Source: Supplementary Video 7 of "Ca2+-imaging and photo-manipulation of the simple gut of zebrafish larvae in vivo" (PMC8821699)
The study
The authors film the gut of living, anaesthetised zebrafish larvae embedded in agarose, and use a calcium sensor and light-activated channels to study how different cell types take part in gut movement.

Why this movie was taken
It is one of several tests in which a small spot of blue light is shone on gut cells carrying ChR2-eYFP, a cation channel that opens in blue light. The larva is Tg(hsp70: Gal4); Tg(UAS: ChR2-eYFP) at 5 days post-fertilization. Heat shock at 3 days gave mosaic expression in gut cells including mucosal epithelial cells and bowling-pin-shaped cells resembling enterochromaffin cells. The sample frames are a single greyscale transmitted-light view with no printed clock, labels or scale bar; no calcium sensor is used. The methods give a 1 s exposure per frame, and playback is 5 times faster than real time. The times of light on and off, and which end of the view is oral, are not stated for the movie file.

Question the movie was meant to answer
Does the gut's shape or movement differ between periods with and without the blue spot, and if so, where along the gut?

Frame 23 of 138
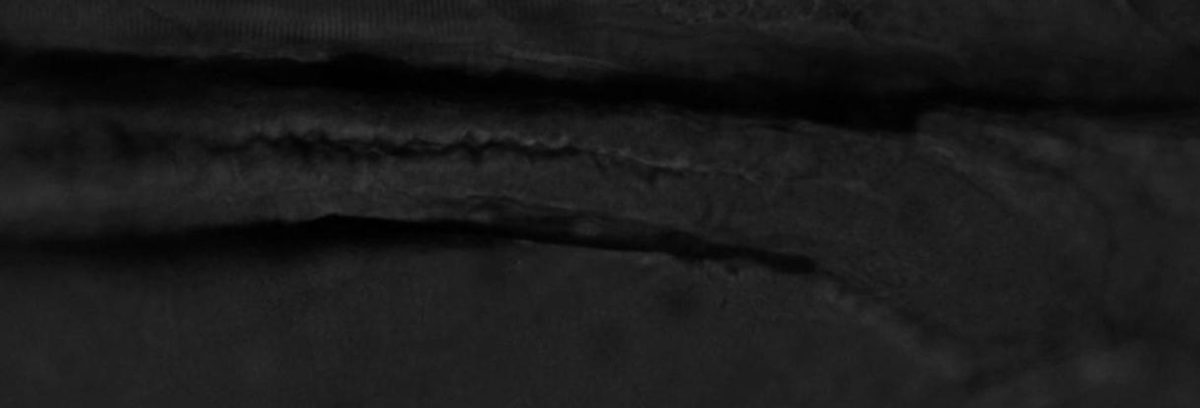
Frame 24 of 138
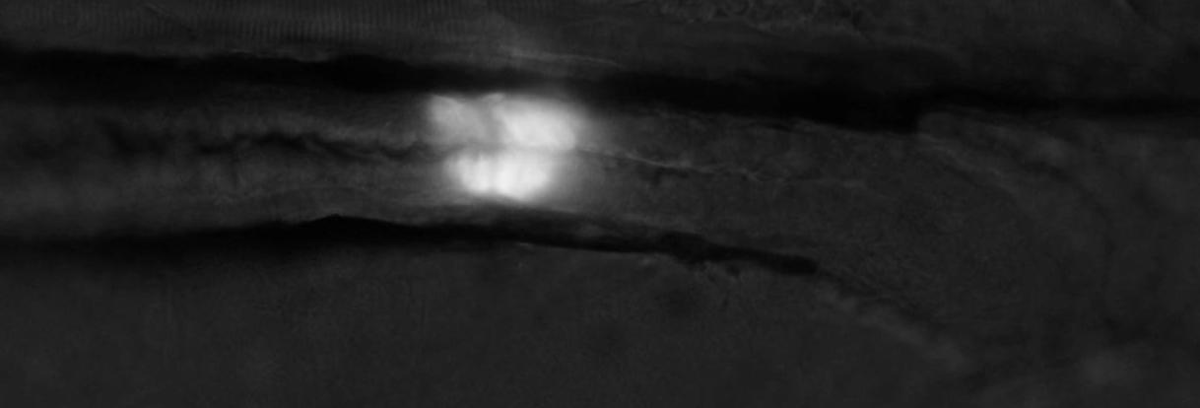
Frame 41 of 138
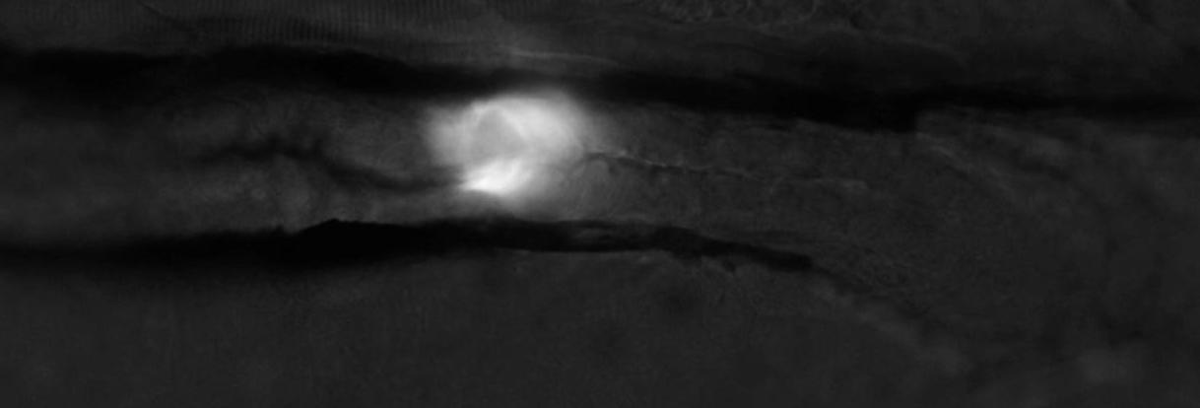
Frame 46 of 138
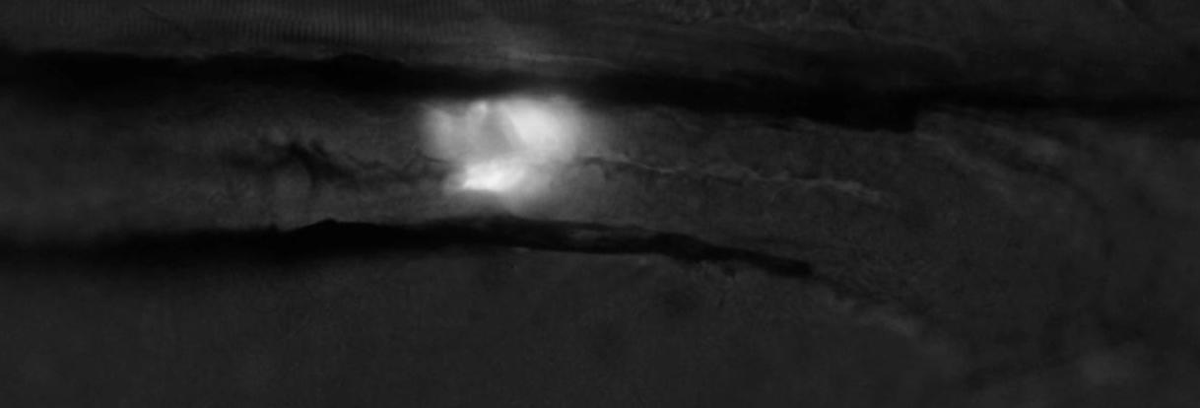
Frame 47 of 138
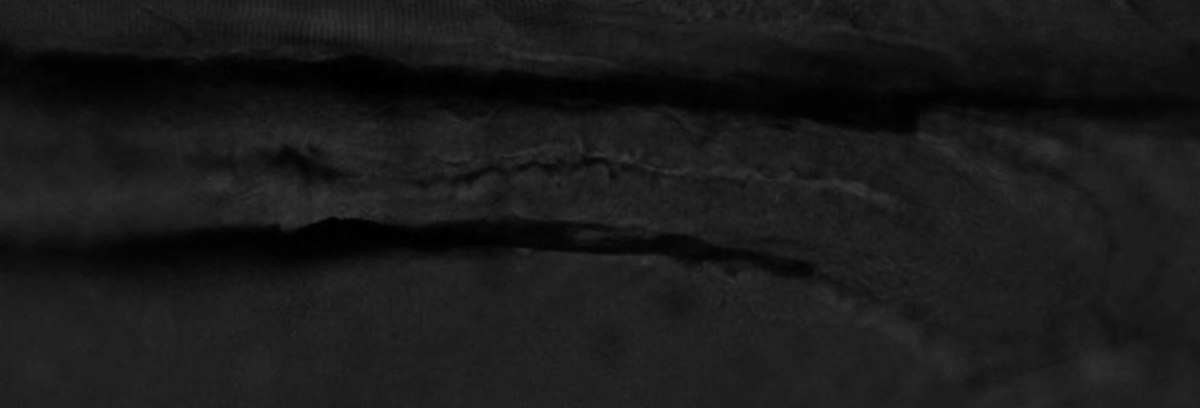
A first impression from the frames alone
One-sided activity around the spot in the only pulse that met a nearly still gut. Seen: after light-on at frame 24 the pleats beside the spot retreat at frame 28, and vigorous folding follows on the side away from the bend (35-41). The bend side barely moves until about frame 43, and folding subsides by frame 52. Established: enteric reflexes are polarised, with excitation oral to a stimulus and inhibition anal to it. Inference: if the bend leads to the vent, a depolarised patch of epithelium or EC-like cells may have engaged an ascending excitatory pathway rather than simply squeezing locally. Slight unfolding at 20-23 and the loss of this restriction in pulses 2 and 3 weaken the case.

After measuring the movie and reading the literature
One-sided gut folding at first light pulse
When blue light first hit a patch of one fish larva's gut, the mouth side folded more than the vent side; the authors already report this, but only one of three pulses was clearly one-sided throughout, and similar bouts also began in the dark.

Only one of three light pulses, in one larva, was one-sided throughout, and the tests that would name a cause (unexpressing siblings, nerve or serotonin block) are not in the paper's movies.

What is seen: in the first pulse, at frames 35-42, the gut away from the bend moves at 5.6 px per frame and the bend side at 2.2; a similarity measure agrees. The active side is oral. A reference body region and the GFP control stay flat.

The setting was not a still gut. The anal side was the active one at frames 1-16 and fell quiet before light, while the oral side was already speeding up slightly. Anal quiet therefore cannot be read as light-driven inhibition. The first movement after light, at 25-29, was two-sided, as a local squeeze would give, but it was clear in only one of three pulses and absent at the start of pulse 3. Vigorous oral folding followed about 11 frames after light, from the oral edge toward the spot; this order too was clear in one of three bouts.

Later pulses had oral-to-anal ratios of 1.14 and 1.21. Pulse 2 began inside an ongoing bout; pulse 3 opened with an oral lead at 117-120 before the anal side caught up, which favours the authors. Against them, oral movement also started in the dark at 59-61 and at 113. Across the movie, oral motion is weakly tied to light (p=0.05) and the asymmetry is not (p=0.08).

In Video 3, where light drives circular muscle, oral motion rose in both pulses (0.12 to 0.30, 0.09 to 0.25) without an anal rise, although the paper reports no adjacent contraction. That hints that stimulated epithelium is not required, but one rise began before light and the anal baseline was already high.

My reading, an inference, is a local constriction combined with spontaneous oral bouts, about 50%. An ascending reflex from epithelial or enterochromaffin-like cells is about 25%; the movie cannot decide.

The finding is the paper's own statement for this movie, in text, legend and Figure 6r-u. The anal kymograph in Figure 6t already shows disturbance in later pulses. Spontaneous contractions by this age, polarised reflexes and motility effects of enteroendocrine cells in mice are known. What remains is a caution about how far one larva supports 'not at the anal part'.

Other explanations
A. Ascending excitatory reflex from epithelial or EC-like cells (authors, first reader), about 25%. For: oral end is left; oral folding in pulse 1 and oral lead at 117-120 in pulse 3; polarised reflexes are established (PMC3997013). Against: 11-frame delay, arrival toward the spot in pulse 1, dark bouts, both sides active in pulses 2 and 3; anal quiet preceded light, so anal inhibition is not shown.
B. Mechanical reflex: any constriction distends or shifts fluid into the oral gut and triggers a bout, about 12%. For: Video 3. Against: paper reports no adjacent contraction there; its bouts also occur without light.
C. Spontaneous motility only, no light effect, about 10%. For: dark bouts; shift tests not below 0.05. Against: prompt movement at 25-29 in pulse 1; activity highest in light.
D. Artefact, about 3%. Against: reference body region flat at 0.66-0.72; GFP control flat; bend-side motion is detected at frames 1-16 and in pulses 2 and 3. For: the upper body-muscle region also moved somewhat in light (0.9 to 1.4), probably dragged by the gut.

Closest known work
Nearest: PMC8821699, the source (opened): same larva, movie and claim. What is left as new is only a caution: whole-pulse one-sidedness in 1 of 3 pulses, with bouts in the dark.
PMC10032656 (opened, passages): chemogenetic activation of mouse enteroendocrine cells, including Tac1 enterochromaffin cells, speeds transit. Same idea; no local spot or oral/anal comparison.
PMC3997013 (opened, passages): rabbit colon, distension evokes oral contraction and anal relaxation. Same polarity; mechanical stimulus.
PMC7859111 (opened, passages): review; spontaneous anterograde and retrograde contractions in zebrafish by 4 dpf (citing Holmberg 2003).
PMC10245550 (opened, passages): optogenetic chick gut; cites the source for local contraction only when muscle is driven.
PMC8039938: search abstract only.

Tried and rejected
Kymographs by eye, since the halo hides pleats near the spot. Ventral-wall tracking, unstable at x=640 and 720. Phase correlation failed on an argument; replaced by template matching. A check labels for Videos 3 and 4 swapped, corrected from the file list and frames. Centroid order too flat for a propagation speed. Claim that all bouts travel toward the spot withdrawn: clear in 1 of 3. A light-shift test on Video 3 was not run because the call limit was reached.

